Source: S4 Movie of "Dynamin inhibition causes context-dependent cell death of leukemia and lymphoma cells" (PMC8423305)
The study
The authors treat human leukemia cell lines with small-molecule inhibitors of dynamin, a GTPase involved in clathrin-mediated endocytosis and cytokinesis, and follow the cells by flow cytometry and live imaging.

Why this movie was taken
It is the treated recording of THP-1 cells, a human monocytic leukemia line that grows in suspension; a separate movie shows THP-1 cells without inhibitor. The dynamin inhibitor MitMAB (5 µM) was added at 0 min. The medium contains two dyes: CellEvent Caspase-3/7 (green, reports active caspase-3/7) and DRAQ7 (red, a nuclear dye that enters cells whose plasma membrane is permeabilized). Where green and red overlap, the merge looks yellow. Single panel: differential interference contrast (grey) merged with both fluorescence channels, 10X objective, cells in a chamber slide at 37°C and 5% CO2. One image every 10 min, 144 frames; the printed clock (read as hours:minutes) runs from 00:00 to 23:50. Scale bar 50 µm.

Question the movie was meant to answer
Over about a day with the inhibitor, do the green and red signals change in individual cells, and if so, when and how do the two relate in time?

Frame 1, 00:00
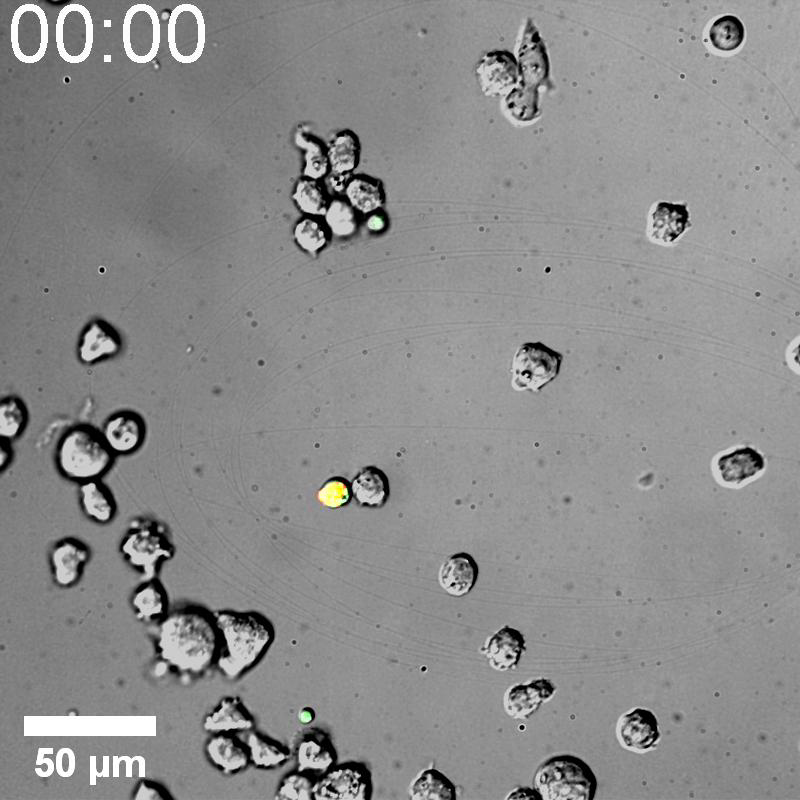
THP-1 monocytic cells depend on dynamin, a GTPase that assembles around the necks of clathrin-coated pits and cuts vesicles free, and that also helps daughter cells separate at the end of cytokinesis. MitMAB is known to interfere with dynamin's binding to membrane lipids. It is also a charged, surfactant-like amphiphile, so it could act on membranes more directly.

The two dyes separate possible routes of death. CellEvent lights up once caspase-3/7 cleaves it and frees its DNA-binding dye, whereas DRAQ7 reaches DNA only after the plasma membrane fails. Apoptosis followed by secondary necrosis should give CellEvent first and DRAQ7 later; direct membrane rupture could give DRAQ7 without prior caspase activity.

At time zero nearly all cells lack both signals, so they have intact membranes and no detectable caspase-3/7 activity. Many have ruffled, angular or elongated outlines, suggesting an active actin cortex, and they sit singly or in loose clusters. A few much larger, rounded cells may be preparing to divide or be polyploid, but nuclei are not resolved. One shrunken cell already carries both signals, and two small bodies, probably apoptotic remnants, carry CellEvent alone. These are most likely background death from before the drug could act.

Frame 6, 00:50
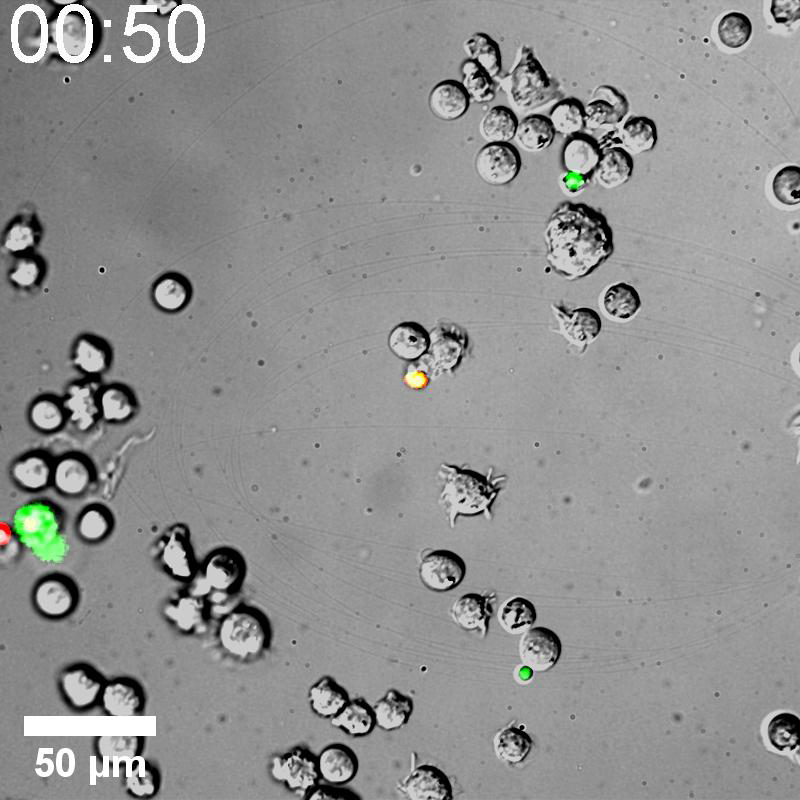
Most THP-1 cells still keep their membranes sealed and caspase-3/7 below detection 50 minutes into MitMAB, so the drug has not caused rapid, widespread lysis. The unlabelled cells stay active, gathering into a larger cluster and changing outline between images. One rounded cell is replaced by two smaller touching cells by 00:10, possibly a division finishing. By now many are round while others bear spiky protrusions. Untreated THP-1 cells stay mostly ruffled or elongated over the same hours, so the rounding is probably an early drug effect on the cortex, although different cells drift through the field.

The small CellEvent-only body on the cluster stays DRAQ7-negative throughout, so its membrane probably still excludes dye long after caspase activation. The original double-positive cell travels out of view alongside an unlabelled neighbour.

A DRAQ7-positive cell without visible CellEvent passes the edge at 00:40. A bright CellEvent-positive clump, a DRAQ7-positive cell beside it and another double-positive body are present at 00:50. None can be traced to a cell turning on in view. They probably drifted in already dying, so the order of the two signals is still untested.

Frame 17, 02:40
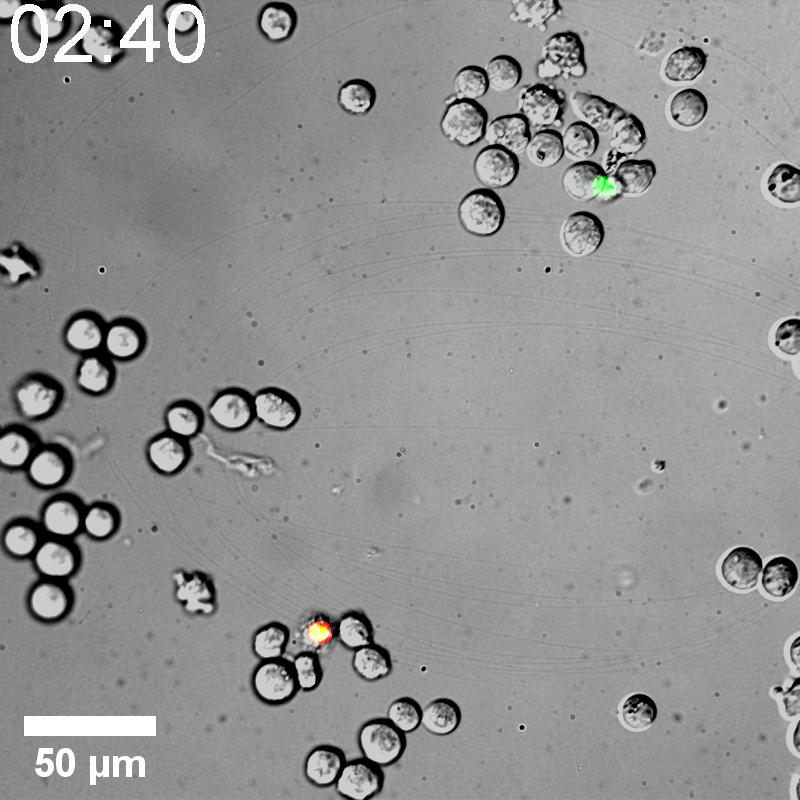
Most THP-1 cells remain sealed and without detectable caspase-3/7 activity at 02:40, so death is still confined to scattered cells. Many are now smooth and round, whereas untreated cells at this time are still ruffled and elongated. The few knobbly or lobed ones also exclude DRAQ7, so a deformed cortex does not by itself mean a failed membrane.

The first hints about signal order disagree. The CellEvent-bright clump, followed by its accompanying DRAQ7-positive body, has a clear DRAQ7 core by 01:00, as expected when apoptosis ends in secondary necrosis. Another cell, entering strongly DRAQ7-positive with almost no CellEvent at 01:20 among unlabelled neighbours, gains wide CellEvent overlap by 01:50 and keeps it to 02:40. Its membrane may have failed before caspase activity became detectable, or weak early CellEvent may be masked by strong DRAQ7. Its onset is unseen, so direct MitMAB damage is only one possibility.

The CellEvent-only material in the cluster spreads between neighbours but stays DRAQ7-negative, perhaps a fragmenting apoptotic remnant.

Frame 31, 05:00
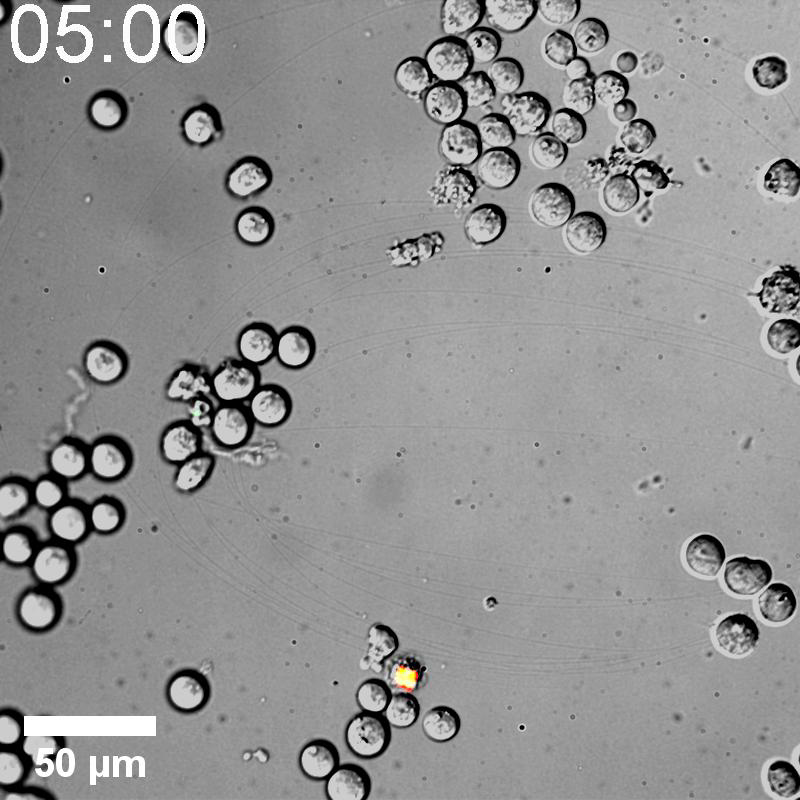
Most THP-1 cells remain sealed and caspase-negative five hours into MitMAB. More join the large cluster, and strongly knobbly cells still exclude DRAQ7.

The best candidate so far for a death starting in view is a small round cell in the mid-left group. It appears to shrink into a knobbly body by 03:30, then into compact, ring-like pieces by 03:50. CellEvent first appears in them at 04:00 and comes and goes at the limit of detection up to 05:00, without DRAQ7. Shrinkage and fragmentation before membrane failure fit apoptosis, although crowded neighbours make its identity only probable and the signal is weak.

The CellEvent-only remnant in the large cluster is still visible at 02:50 and undetectable from 03:00, never having become clearly DRAQ7-positive. Its DNA-bound dye may have dispersed or degraded, or neighbouring monocytic cells may have engulfed it; uptake is not visible. CellEvent is therefore not a permanent death record.

The older double-positive cell keeps both signals, so its DNA still holds both dyes hours after membrane failure.

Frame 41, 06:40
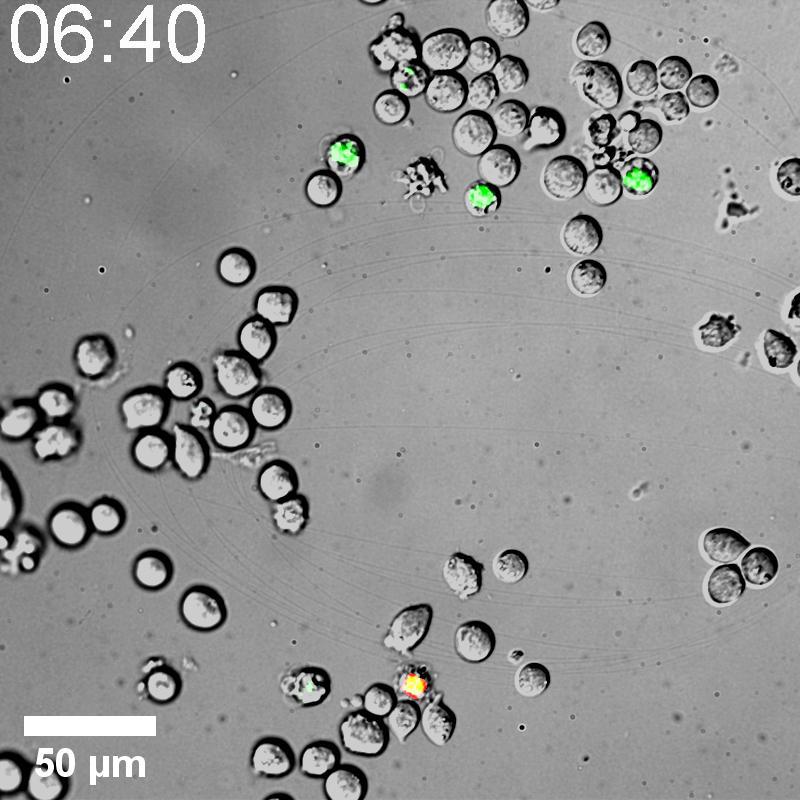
THP-1 cells now begin activating caspase-3/7 in view, several within about 90 minutes, while their membranes still exclude DRAQ7. At the lower edge of the large cluster, a cell that is heavily blebbed at 05:00 draws into a compact body with weak CellEvent at 05:10 and is bright by 05:40. A second cell lights up on the cluster's far side at 05:40. A third, just outside it, is probably the knobbly, unlabelled cell seen there from 05:20, and turns positive at 06:00. Two more are faintly positive by 06:40, and the one in the lower group has blebbed since about 06:00.

In several cells, then, blebbing precedes detectable CellEvent, perhaps through early caspase cleavage of the kinases that control actomyosin, or through a direct drug effect on the cortex. Other knobbly cells remain unlabelled, so this shape alone does not predict death.

None of these cells gains DRAQ7, the earliest after 90 minutes, which favours apoptosis over immediate lysis. The ring-like fragments also stay DRAQ7-negative, their CellEvent flickering at the limit of detection. Most cells remain unlabelled, so commitment is asynchronous.

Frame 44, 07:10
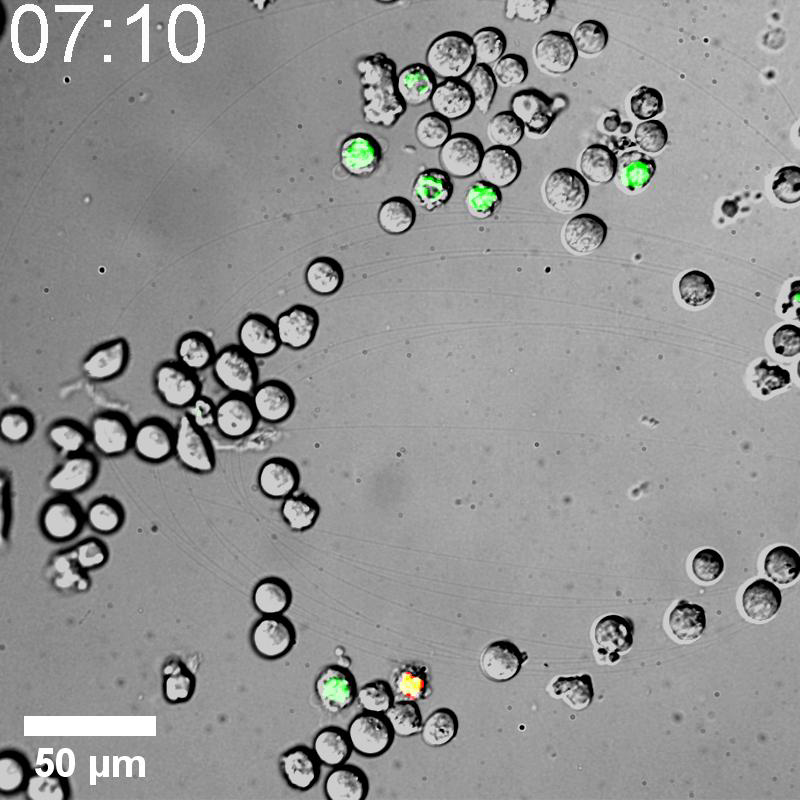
Caspase-3/7 activation keeps spreading through the THP-1 cells one at a time, and one cell now shows the order of events clearly. Just outside the large cluster, a cell still unlabelled and thrown into branching blebs at 06:40 has pulled back into a compact, knobbly body with faint CellEvent by 06:50, and is bright by 07:10. This strengthens the case that violent cortical contraction can precede detectable caspase activity. Probably a little active caspase already drives actomyosin by cleaving ROCK1, which is needed for forceful apoptotic contraction and blebbing [PMC8087448], before enough freed dye accumulates on DNA.

The two faint cells at 06:40 also brighten, most clearly the one in the lower group, so their weak signal was the start of activation. No newly activated cell gains DRAQ7; the earliest has now excluded it for about two hours.

Several heavily lobed cells remain negative for both dyes, and one in the mid-left group briefly smooths before becoming knobbly again, so some surface deformation is reversible.

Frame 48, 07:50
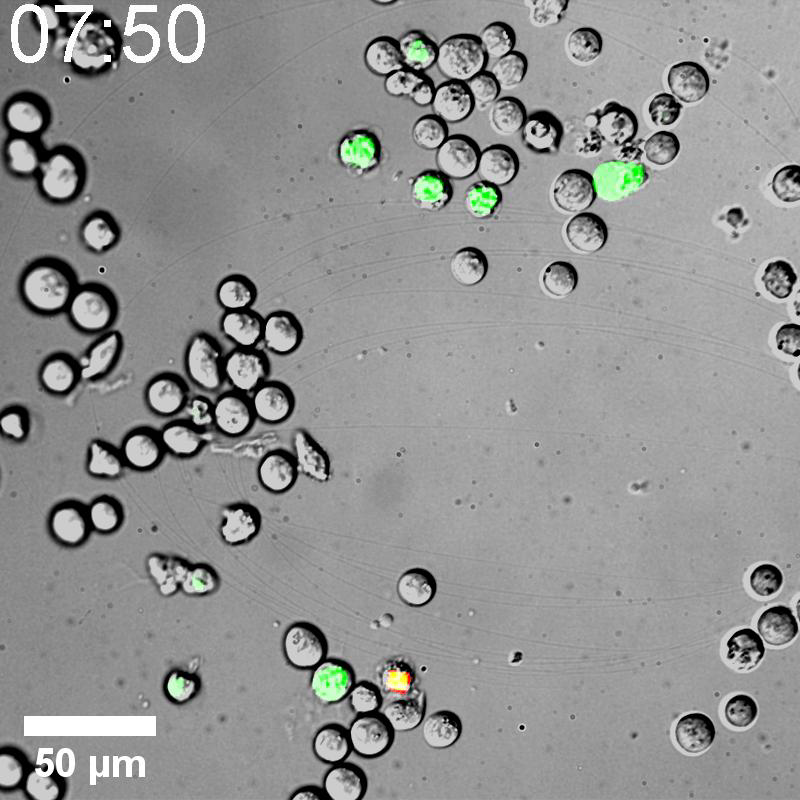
Caspase-3/7 activation reaches two more THP-1 cells, both deformed beforehand. A small lobed cell to the left of the lower group is unlabelled until 07:30, faintly CellEvent-positive at 07:40 and brighter at 07:50. Above it, one lobe of a heavily blebbed mass turns on only at 07:50, after at least 40 minutes of deformation, so blebbing again precedes detectable CellEvent. In contrast, a knobbly cell in the mid-left group is smooth and unlabelled at 07:50, another sign that this shape is reversible.

The CellEvent-positive cell on the right of the large cluster, active since 05:40, enters a different phase. Its signal, confined to a core at 07:10, spreads through an elongating, swelling body by 07:50. It is probably losing volume control as apoptosis progresses, with mobile dye or nucleic acid fragments leaving the core, although overlap with a neighbour could exaggerate its size. DRAQ7 is still undetectable there, so swelling does not yet mean measurable permeability. The earliest activated cell has now excluded DRAQ7 for about 160 minutes.

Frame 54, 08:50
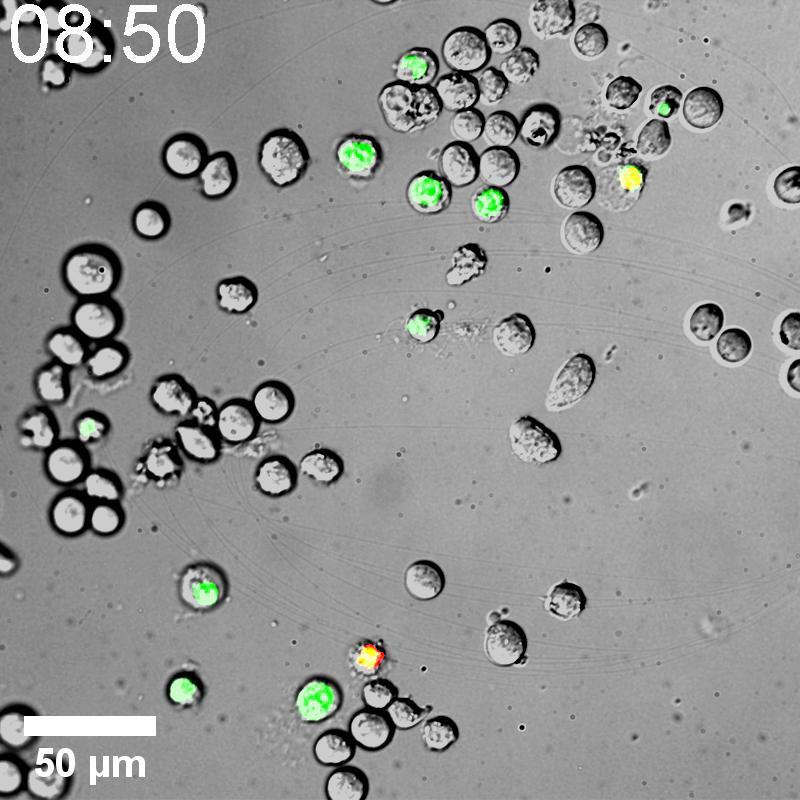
The swollen THP-1 cell beside the large cluster now completes the sequence from caspase activation to membrane failure in view. CellEvent-positive since 05:40, it shows a trace of DRAQ7 at 08:00 and a clear core at 08:10, about two and a half hours later. By 08:50 it has lost its diffuse CellEvent signal, leaving a pale ghost around a compact double-positive core. Permeabilization probably lets DRAQ7 reach condensed chromatin while soluble contents leak out: apoptosis progressing to secondary necrosis.

The timing varies: the earliest activated cell still excludes DRAQ7 about 220 minutes after its weak onset.

The blebbed mass at lower left rounds into a larger body with a bright CellEvent core, but no DRAQ7. In the drifting group below the cluster, a round cell gains CellEvent specks at 08:30 and strengthens at 08:40, when fine processes surround it. It had no large blebs just before, so conspicuous blebbing need not come first.

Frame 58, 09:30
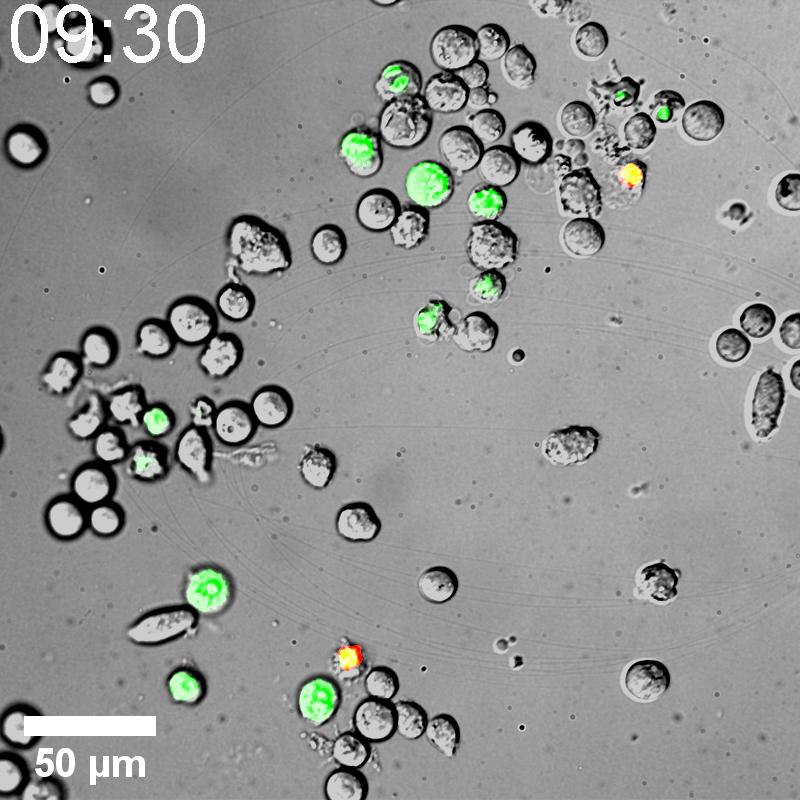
Caspase-3/7 activation spreads to three more THP-1 cells, each after its cortex deforms. The strongly blebbed mid-left cell pulls back into a knobbly body by 09:00 and shows faint CellEvent at 09:10. The knobbly cell below the large cluster sprouts blebs by 09:00 and turns positive at 09:20, and a cell beside the double-positive ghost extends processes before showing a small CellEvent spot by 09:30.

The drifting cell that became positive at about 08:30 now extends thin processes, which become long and branching by 09:10. They are shorter and thicker at 09:20 and gone by 09:30, when the cell is compact with blebs on one side, so most were probably drawn back in. They resemble the long apoptopodia known from dying THP-1 monocytes [PMC4490561], so dramatic remodelling can also follow caspase activation.

The positive cell at the cluster's lower left swells, its signal filling the body by 09:20, as in the cell that later ruptured. It still excludes DRAQ7. In the ghost, DRAQ7 now dominates the core, probably through continued dye entry or CellEvent loss.

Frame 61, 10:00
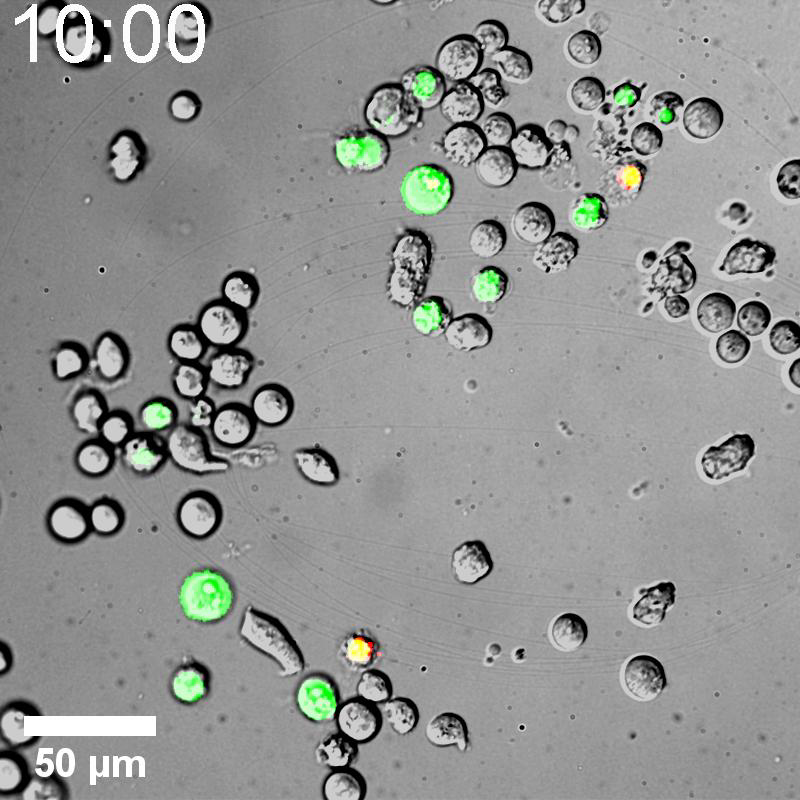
The swollen THP-1 cell at the lower left of the large cluster now starts to lose its membrane barrier, as its earlier swelling suggested. A small DRAQ7 overlap appears by 09:50 and strengthens by 10:00, about 30 minutes after CellEvent filled the body. CellEvent still fills the cell, so permeabilization is probably at an early stage, with DRAQ7 reaching condensed chromatin before the contents leak away. This second in-view example supports the order caspase activation, swelling, then membrane failure.

Two other CellEvent-positive cells, at the cluster's left edge and at lower left, also enlarge as their signal spreads, but still exclude DRAQ7. The recently activated cell near the ghost instead draws in its processes and brightens into a compact body.

A large cell in the upper cluster gains faint CellEvent specks from 09:40, either early activation or an attached or engulfed apoptotic fragment. Right of the cluster, a big unlabelled cell throws out balloon-like blebs, which become elongated lobes by 10:00; its fate remains open.

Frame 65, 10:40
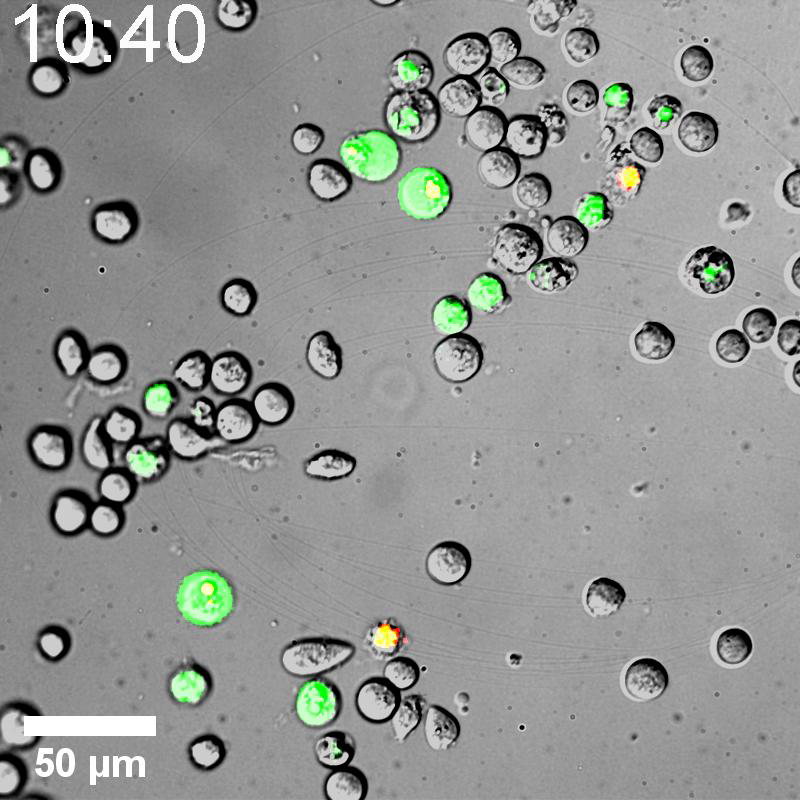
Two more THP-1 cells complete the sequence from caspase activation to membrane failure, both the enlarging cells that still excluded DRAQ7 at 10:00. The lower-left cell gains small overlapping cores by about 10:20 to 10:30. The cell at the large cluster's left edge swells further and rounds up, then shows overlap at 10:40. These bring the in-view examples of swelling before permeabilization to four. Permeabilization need not empty a cell quickly: CellEvent still fills the swollen cell that first showed DRAQ7 by 09:50.

Activation also spreads. The big ballooning cell right of the cluster pulls in its lobes, becoming faintly positive at 10:20 and brighter in its core by 10:40. A nearby knobbly cell sheds or extends blebs at 10:20 before CellEvent spots appear by 10:30. In the large upper-cluster cell, the specks grow into a central body, favouring its own activation over an attached fragment.

An elongated, waisted body rounds up, lobes again and re-rounds without CellEvent. This could be reversible contraction or failed division; unresolved nuclei leave it open.

